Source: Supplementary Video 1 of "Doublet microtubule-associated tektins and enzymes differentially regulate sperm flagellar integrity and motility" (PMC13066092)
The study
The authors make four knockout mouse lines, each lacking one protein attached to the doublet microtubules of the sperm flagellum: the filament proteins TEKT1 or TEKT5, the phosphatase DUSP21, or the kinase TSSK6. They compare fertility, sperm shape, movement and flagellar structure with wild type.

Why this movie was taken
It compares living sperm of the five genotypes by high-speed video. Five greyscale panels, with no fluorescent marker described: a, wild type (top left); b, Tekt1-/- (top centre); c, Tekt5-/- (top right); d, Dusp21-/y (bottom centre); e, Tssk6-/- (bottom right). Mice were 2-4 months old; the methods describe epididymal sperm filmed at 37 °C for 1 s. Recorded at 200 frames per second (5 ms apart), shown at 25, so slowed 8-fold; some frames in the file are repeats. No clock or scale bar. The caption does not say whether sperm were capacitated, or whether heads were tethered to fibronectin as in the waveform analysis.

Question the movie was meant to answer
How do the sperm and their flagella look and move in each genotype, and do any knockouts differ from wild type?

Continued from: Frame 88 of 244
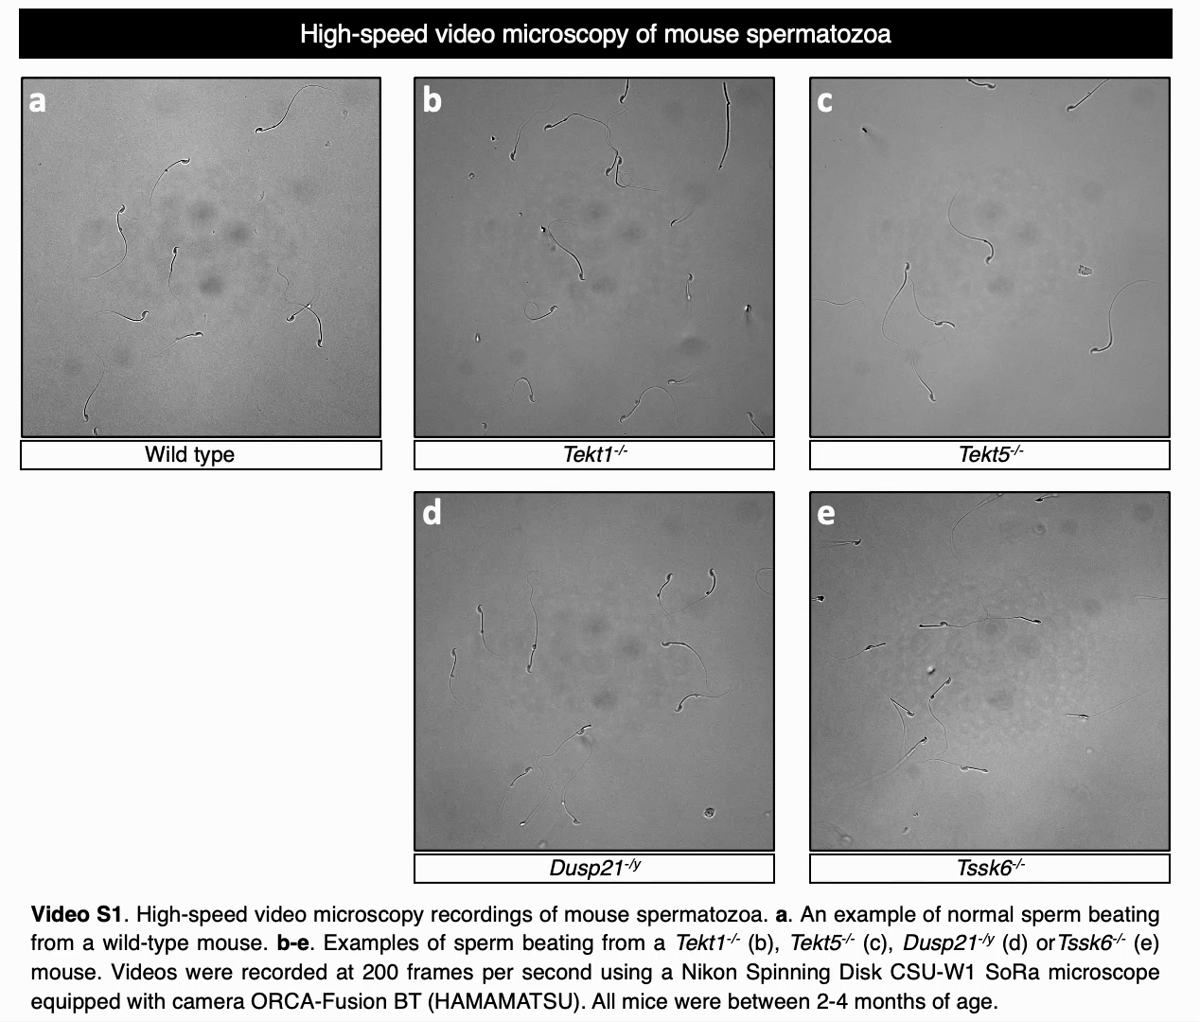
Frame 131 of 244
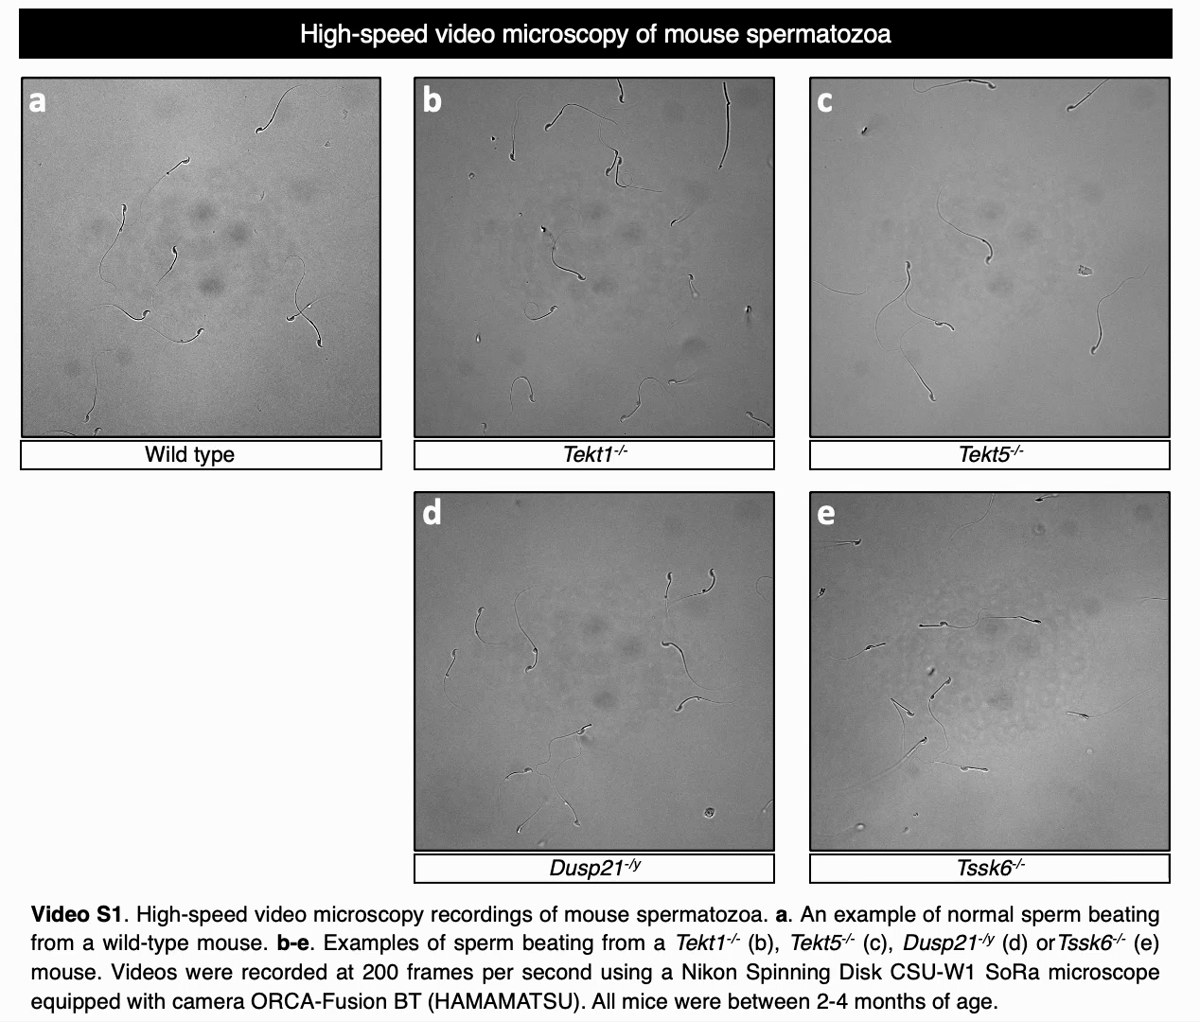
Wild-type, Tekt5-/- and Dusp21-/y sperm sustain beating through roughly another 0.2 s, with heads still anchored apart from the free Dusp21-/y cell at the lower left. In Dusp21-/y, the strongly arched right-hand cell now carries an S-shaped curve, while a previously straight midpiece on the left has become hooked. Dynein-driven sliding therefore still forms and releases bends without DUSP21. Tekt5-/- midpieces and distal tails also remain flexible, except in one straight cell at the upper right that has not moved.

The arched upper Tekt1-/- cell has a sharper proximal bend and a straighter distal stretch, and the tail to its left has swung upright. Both changes build up as a slow turn about the head with small ripples on top, not as full strokes. One cell on the right is more regular, flicking its midpiece to and fro about six times per second. The long straight tail and the coiled cell remain fixed.

Tssk6-/- rods and folds have now persisted for about half a second, consistent with a rigid proximal flagellum. The thin tails of two cells keep beating beyond them, and one right-hand rod has tilted slightly. The upper-edge tail now carries an opposing pair of bends, more like a beat than drift, although out-of-focus bodies nearby are also moving.

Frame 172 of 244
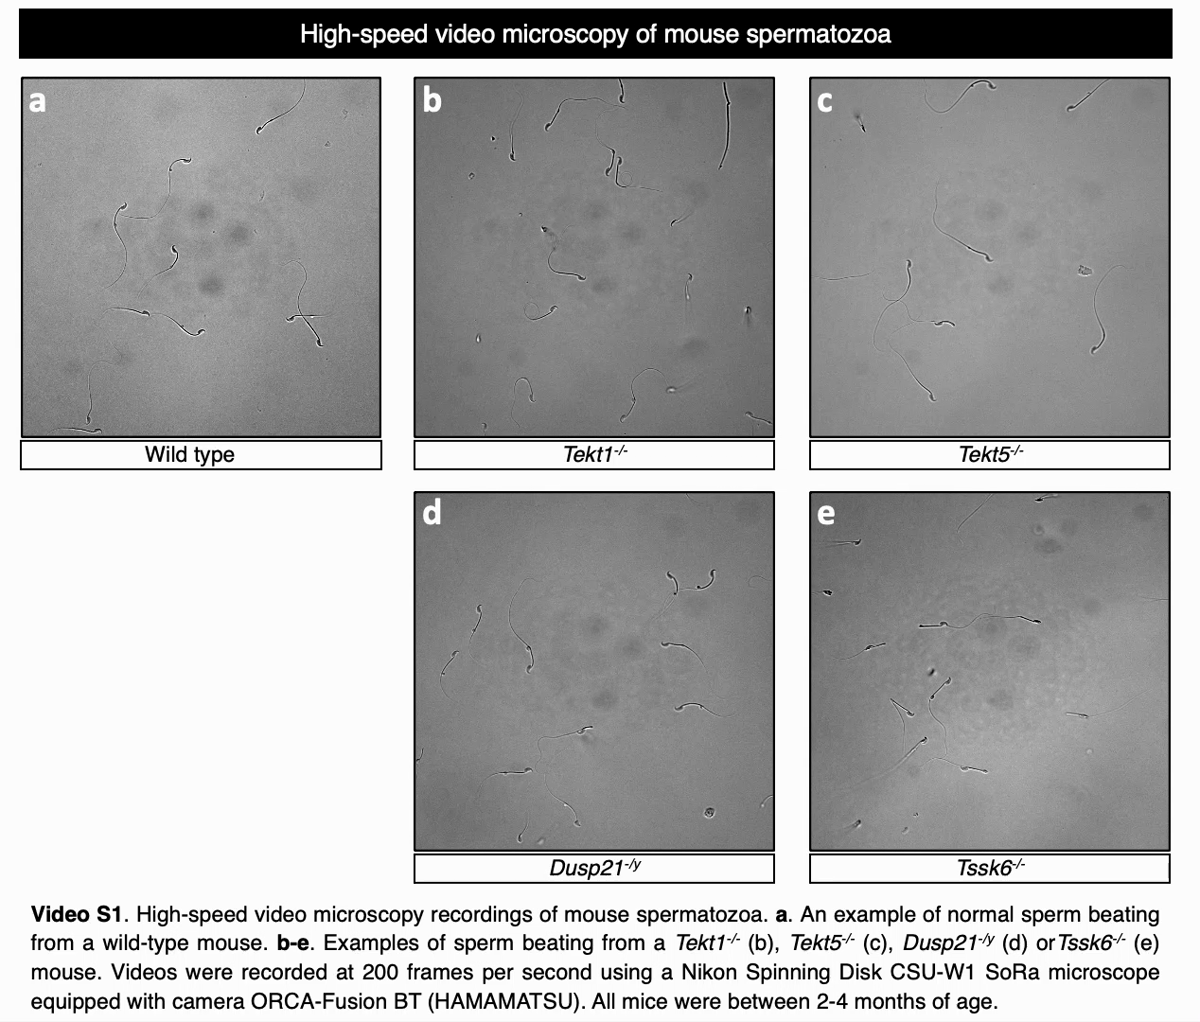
Wild-type, Tekt5-/- and Dusp21-/y sperm keep reversing their bends over another 0.17 s, so their dyneins remain active. The second wild-type cell from the top, nearly straight before, now bends sharply just behind the head. The central Tekt5-/- midpiece has unbent, and the hooked left-hand Dusp21-/y cell has straightened. Both midpiece and principal piece therefore stay flexible without either protein.

Tekt1-/- sperm remain uneven. The central cell has a sharper bend behind its midpiece, and a lower cell's tail has swung into an upright arc. The hook-shaped cell nearby keeps its overall outline, but its thin tail wriggles, so it is alive; the long straight tail and the coiled cell hold still. Loss of TEKT1 permits bending, but few cells here make the large, regular strokes seen in wild type.

Tssk6-/- rods and folds persist while thin tails ripple past them. Because the beating tails are free to move, adhesion along the glass cannot explain every cell; the midpieces seem mechanically locked, perhaps where the flagellum has doubled back. Several other Tssk6-/- cells show no regular beat in either part, so the active principal pieces are a subset. The upper-edge tail has moved again as its cell leaves the field.

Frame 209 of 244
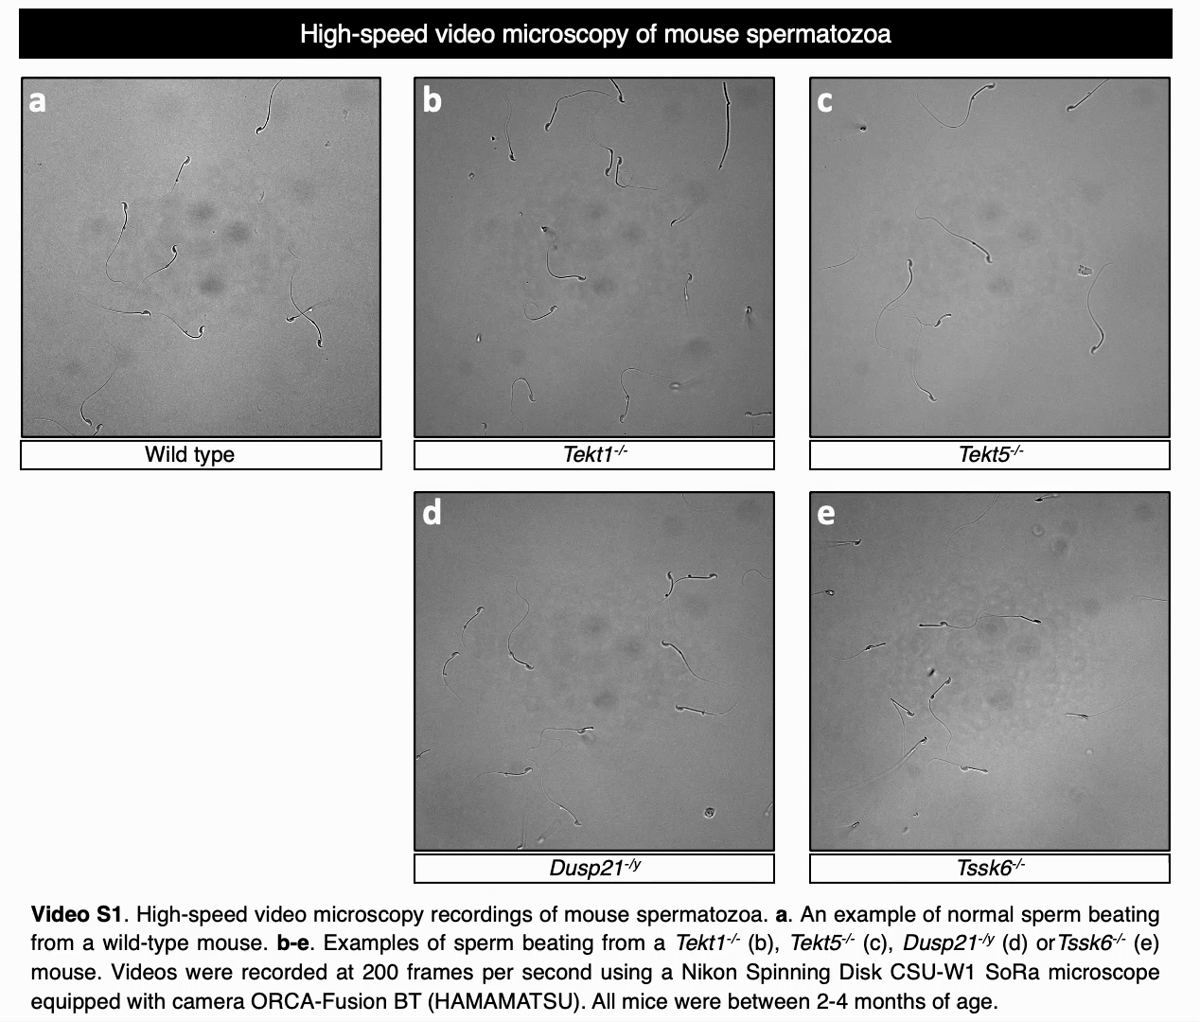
Wild-type dyneins are still reversing the bends with little sign of fatigue after most of a second. The second cell from the top has straightened its hooked midpiece, and in the latest 25 ms the left cell of the lower pair opens from a curved to an almost straight tail. This opening is the quicker part of an uneven cycle; wild-type midpieces repeat about every 0.1 s, roughly 9-12 beats per second. Dusp21-/y midpieces also change curvature, several on the right straightening while one left of centre curves back toward its tail. Tekt5-/- tails again redistribute their bends. Neither loss prevents sustained bending, but both sets of cells keep to a slower rhythm, about 5-8 beats per second in most.

Tekt1-/- remains mixed: a lower tail changes from an arc to an upright hook, the arched upper cell has hardly changed beyond small ripples, and the hook-shaped cell keeps its outline while its thin tail moves. The long straight tail and the coiled cell remain fixed.

Tssk6-/- rods and folds persist across many wild-type beats, so a slow midpiece beat is unlikely. Below the central pair, however, a thin tail repeatedly curls and straightens at its end, about every 25 ms, as the whole tail leans slowly to one side. Its dyneins are plainly active; what is missing is bending of the midpiece.

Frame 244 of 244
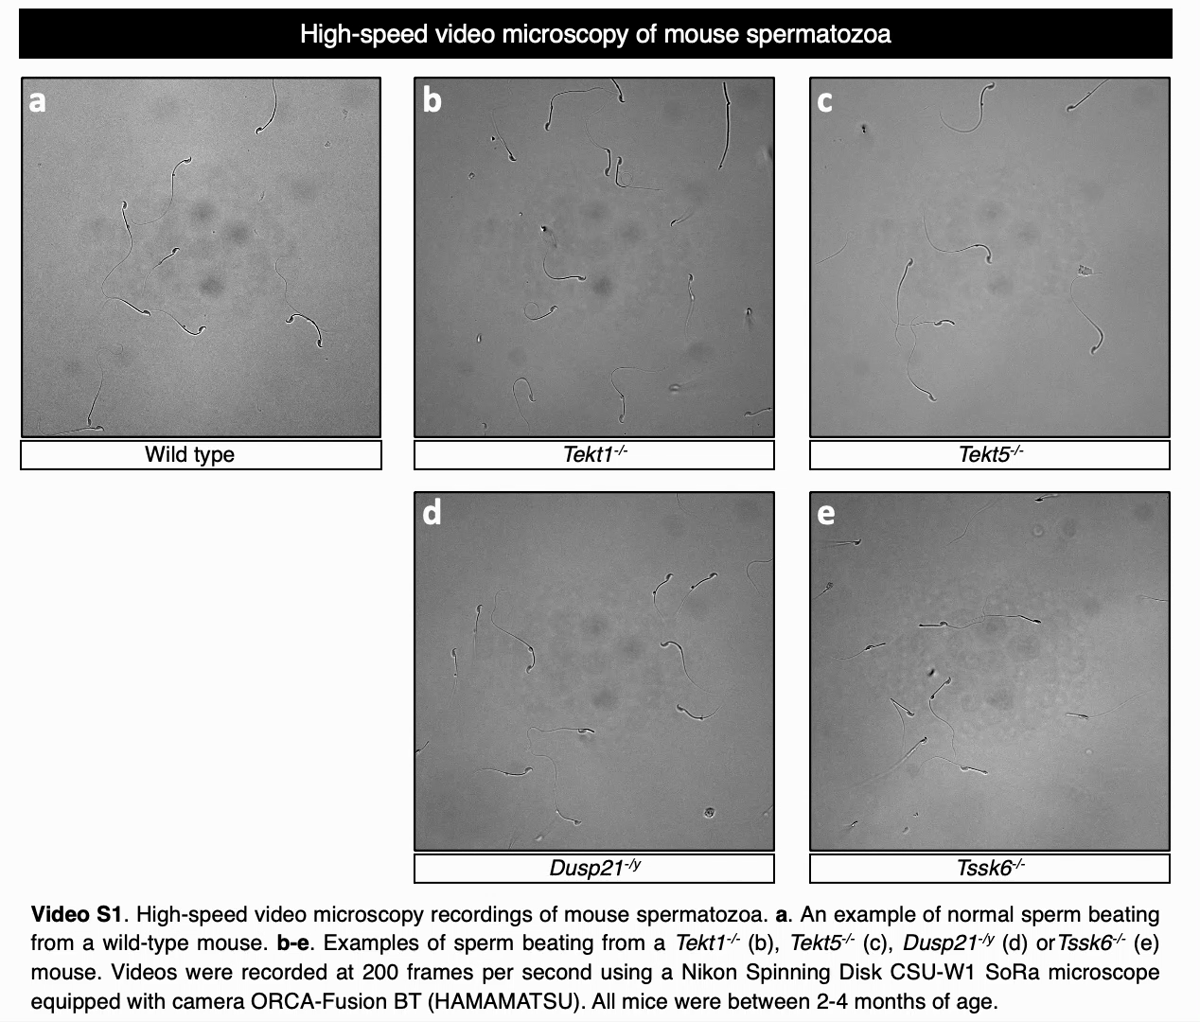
Dynein-driven bending persists to the end of the roughly one-second record in wild-type, Tekt5-/- and Dusp21-/y sperm. In the second wild-type cell from the top the midpiece has curved again and the tail runs into an opposing bend, while one of the right-hand pair arches strongly behind its head. The central Tekt5-/- midpiece, nearly straight before, hooks sharply, and a right-hand Dusp21-/y cell has re-arched as two left-hand cells straighten. Neither protein is needed for repeated bend formation and release, though these anchored heads cannot show swimming speed.

Tekt1-/- sperm stay mixed: a lower tail opens from its upright hook into a wide arc, while the coiled cell and long straight tail do not change. Over the record most Tekt1-/- cells have turned slowly about their heads with small or irregular bends. The effect falls short of paralysis, but wild-type strokes are largely missing from this field.

Tssk6-/- rods and folds finish almost as they began, while thin tails beyond two of them are still beating. TSSK6 loss is therefore the clear outlier in shape, with a bent, immobile proximal flagellum and only small, fast distal waves in some cells. A flagellum that folds near the start of the principal piece could cause this, perhaps through faulty assembly; this movie cannot show whether its kinase activity is responsible.

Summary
The sperm flagellum converts ATP into movement. Dyneins slide neighbouring doublet microtubules, and alternating sliding on opposite sides sends bends toward the tip. Within the first 20 ms, bends shift along tails in all five genotypes. Nearly all heads stay put, probably attached; one Dusp21-/y cell drifts free. Over the 1 s record, wild-type midpieces swing at about 9-12 beats per second. Tekt5-/- midpieces swing at about 5-8 and most Dusp21-/y ones at about 5-7, through arcs at least as wide. Tekt1-/- sperm are irregular: most turn slowly about their heads with small bends, one beats at about 6 per second, and the coiled cell and long straight tail never move. Tssk6-/- midpieces stay rigid, straight, kinked or doubled back, but the thin tail beats beyond at least two of them, at roughly 28 and 40-50 per second with small amplitude. Other work shows that dynein drives the beat; this movie shows only its mechanical result.

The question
Partly answered. Tssk6-/- clearly differs: the proximal flagellum is bent and immobile, and what beating remains is fast, shallow and distal (frames 1-6, 74-92, 183-211). It is not paralysed. Tekt1-/- also differs from wild type here, with few large, regular strokes. Tekt5-/- and Dusp21-/y sperm are mostly normal in shape and beat throughout, but at roughly half to two-thirds of the wild-type rate. That cannot be pinned on the genes: in wild-type mouse sperm the rate changes two- to three-fold with the medium, and hyperactivated cells beat more slowly with stronger bends (PMC4354980), while the caption does not give capacitation state. Each genotype has one short clip, so fertility and swimming speed remain open. The supplied kymograph crosses a small wobbling object in the Tekt5-/- field, not an identified flagellum.

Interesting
Folded midpieces go with fast distal beating. One Tekt5-/- cell and one lower Dusp21-/y cell are doubled back like the Tssk6-/- sperm, and the Dusp21-/y one also sends small waves down its thin tail, roughly 20 per second. A locked proximal flagellum might leave a shorter free length that beats faster, whatever the genotype. In other work Tekt5-/- sperm show more 180° bends (PMC10842264). Sure that the Tssk6-/- tails beat, unsure of the cause; compare folded and straight cells within each genotype.

Beating tails swivel slowly around their heads, by up to about 60° in 1 s in wild type and in both directions. In tethered human sperm a second harmonic of the beat drives such rotation (PMC5680276). Moderately sure it applies here; trace each cell's waveform, rotation and head orientation.

Still and moving Tekt1-/- cells share a field, and a straight, still cell is also present in Tekt5-/-. TEKT1 loss might weaken the beat, or the still cells may be dead. Low confidence; score beat amplitude and motile fraction with a viability dye across several mice, blind to genotype.

